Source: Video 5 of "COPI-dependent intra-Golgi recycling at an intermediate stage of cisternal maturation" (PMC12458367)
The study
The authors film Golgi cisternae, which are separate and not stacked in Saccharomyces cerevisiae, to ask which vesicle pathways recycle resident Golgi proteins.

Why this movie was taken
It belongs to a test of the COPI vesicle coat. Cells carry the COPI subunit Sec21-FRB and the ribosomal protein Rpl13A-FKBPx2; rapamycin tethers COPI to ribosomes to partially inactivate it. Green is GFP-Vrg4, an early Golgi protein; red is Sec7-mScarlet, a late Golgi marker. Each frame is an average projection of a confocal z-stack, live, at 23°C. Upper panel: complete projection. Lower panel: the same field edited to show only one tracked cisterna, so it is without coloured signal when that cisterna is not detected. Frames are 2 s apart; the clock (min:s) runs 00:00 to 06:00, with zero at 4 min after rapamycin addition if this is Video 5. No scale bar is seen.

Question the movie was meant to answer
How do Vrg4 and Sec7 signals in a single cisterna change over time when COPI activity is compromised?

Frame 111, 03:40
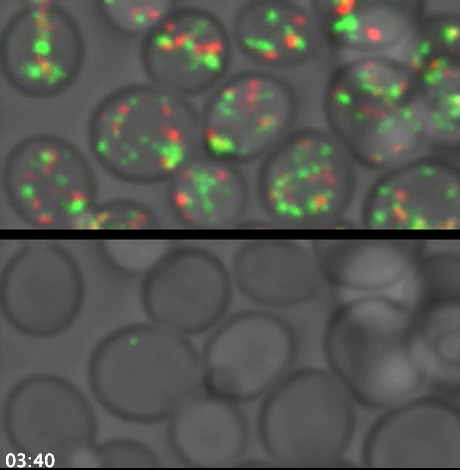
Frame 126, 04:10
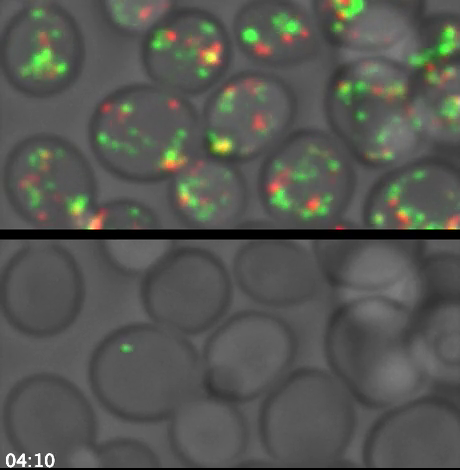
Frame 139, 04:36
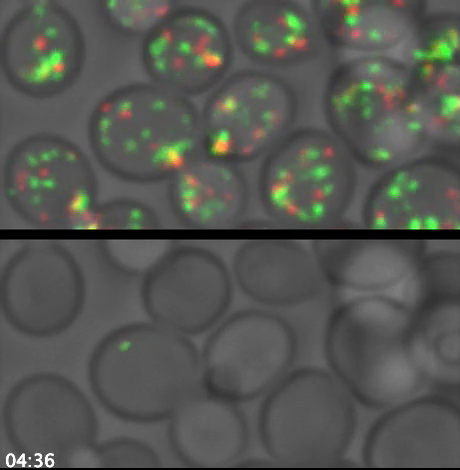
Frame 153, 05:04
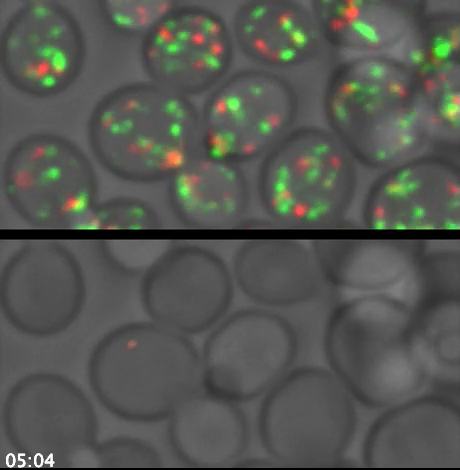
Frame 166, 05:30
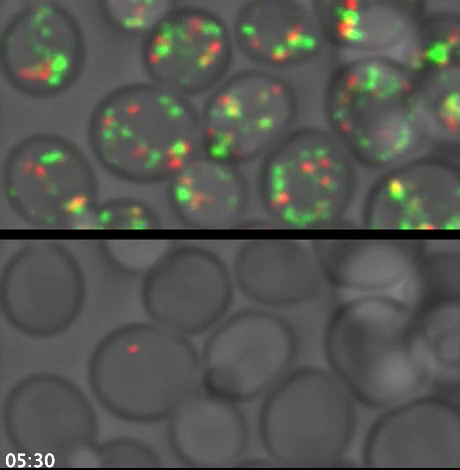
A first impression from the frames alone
Early and late Golgi markers gradually lose their separation during the movie. Spots carrying both Vrg4 and Sec7 become commoner after about 03:20; my earlier measurement was about 25% of the Sec7 area carrying Vrg4 early and nearly 40% late, with little net change in the untreated control. Established work links COPI capture to hybrid Golgi structures. Inference: a progressive hybrid state may be accumulating even though the one tracked cisterna converts cleanly, so cells or cisternae may differ in remaining COPI. Clustering at a few sites could also raise the fraction.

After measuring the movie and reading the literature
Golgi markers mix as COPI is blocked
In one movie of yeast cells 4 to 10 minutes after the COPI vesicle coat is tied to ribosomes, late-Golgi spots that also carry an early-Golgi protein became commoner in all ten cells scored, a step towards the mixed Golgi already published for COPI loss.

In budding yeast each Golgi cisterna is separate; early Vrg4 (green) and late Sec7 (red) normally share one only briefly as it matures. The first reader saw double-coloured spots become commoner. They do, in this one COPI-blocked movie. No second treated movie, FRB-less strain, 3D stack or COPI readout exists here, so the cause is not tested.

The movie is Video 5, and media-4 is its untreated control. Sec7 spots carrying Vrg4 rose from 0.22 to 0.32, in 10 of 10 cells; in the control from 0.215 to 0.254, in 7 of 10. The rise is gradual, without a step at 03:20, and holds over nine thresholds. By spots it is small in the large left cell that the reader named.

How different is the control? Measures focused on single spots separate the movies: excess over a locally shifted control rises in 9 of 10 cells against 6 of 10 (p=0.026), isolated spots in 10 of 10 against 8 of 10 but much less (p=0.014). Cruder measures do not: three pixel measures rise in 7 or 8 of 10 treated cells, but treated-versus-control p is 0.10 to 0.27, and the raw spot rise gives 0.076. These p values are uncorrected and cells of one field share one treatment.

Crowding explains part. Area overlap grew at busy sites and not outside them, and overlap did not outgrow time-shuffled pairing, though that control also absorbs long-lived mixed structures. Rising overlap at isolated spots argues against crowding alone. Blur, bleaching and display bleed do not account for it.

The likeliest cause is known biology: COPI retrieves Vrg4, and with COPI captured Vrg4 leaves later, overlapping Sec7 for longer. The source paper reports residence of 94 s rising to 140 s, and Fig. S4 shows longer coexistence in single traces. So the tracked cisterna converts, but with longer overlap. The 'accumulating hybrid state' is not shown: longer overlap in converting cisternae would give the same numbers. One central-cell site keeps Vrg4 while Sec7 cycles, as in published hybrids, yet three of four control sites traced look similar. Cell-to-cell differences in remaining COPI are untested.

The nearest paper, PMC4758959, already reports hybrid Golgi with Vrg4 and Sec7 after 10 min, including with the ribosomal anchor; the source authors chose 4 min to precede that disruption. What I did not find in print is the gradual rise between 4 and 10 min. Its use would be methodological: COPI activity may still be changing while residence times are measured.

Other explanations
1. Clustering or projection overlap as main cause (about 18%). For: time-shuffled chance overlap rises in both movies (0.29 to 0.39; control 0.28 to 0.37) and observed overlap does not outgrow it (p=0.43); area overlap outside busy sites is unchanged (p=0.77). Against: that shuffle also absorbs stable hybrid sites; isolated spots rise in 10 of 10 cells.
2. Chance drift between two fields, or cell-cycle stage (about 10%). For: one movie per condition, cells in a field are not independent treatments, 7 of 10 control cells rise, one from 0.23 to 0.41; several contrasts n.s. Against: 10 of 10 treated cells rise.
3. Optical artefact (about 2%). Against: spot widths change little (6.2-7.3 px); treated correlation peaks at zero shift early and late; Sec7 loses 9% in the treated and 7% in the control movie; no obligatory bleed. The control's broad correlation peak lies off zero, reflecting neighbouring spots, so the registration test is informative only for the treated movie.
4. Rapamycin effect independent of COPI capture. Untested here; PMC4758959 reports no change with wild-type Sec21 plus rapamycin on a mitochondrial anchor.
5. Stable hybrids with cycling Sec7. The central cell (1 of 4 treated sites traced) keeps Vrg4 while Sec7 rises and falls about three times, but control sites d, f and h (3 of 4) look similar: not diagnostic.

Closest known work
Nearest: PMC4758959 (Papanikou 2015, opened by passages). Same anchor-away method, GFP-Vrg4 with Sec7-DsRed: after 10 min rapamycin, fewer and often larger structures, many with both markers, also with Rpl13A-FKBPx2/Sec21-FRB (Fig. 7 supplement 1); Vrg4 persists while Sec7 cycles. Left as new: only the gradual rise between 4 and 10 min, for which I found no published time course in the passages read.
PMC5047698 (opened by passages): COPI degron; early and trans markers stay together for a prolonged time; other markers, no Sec7 cycling.
PMC12458367 (source, opened): delayed Vrg4 and Tmn1 departure under the same partial block.

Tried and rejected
Results against the reading: time-shuffled excess unchanged (p=0.43); area overlap outside the busiest 15% of each cell unchanged (0.093 to 0.101, p=0.77); spots outside busy sites +0.042, 7 of 10, p=0.23, treated vs control p=0.38; crowded spots treated vs control p=0.27; pixel measures treated vs control p=0.10-0.27. Isolated Sec7 spots outside the ten scored control cells fell (0.133 to 0.058) and those outside the treated cells rose (0.197 to 0.274), so the pooled isolated-spot control in a check looks flatter than the ten cells do (0.105 to 0.142). Several measures were tried and p values are uncorrected.
Rejected: site traces as proof of hybrids (control sites similar); channel shift, blur and bleed as causes.

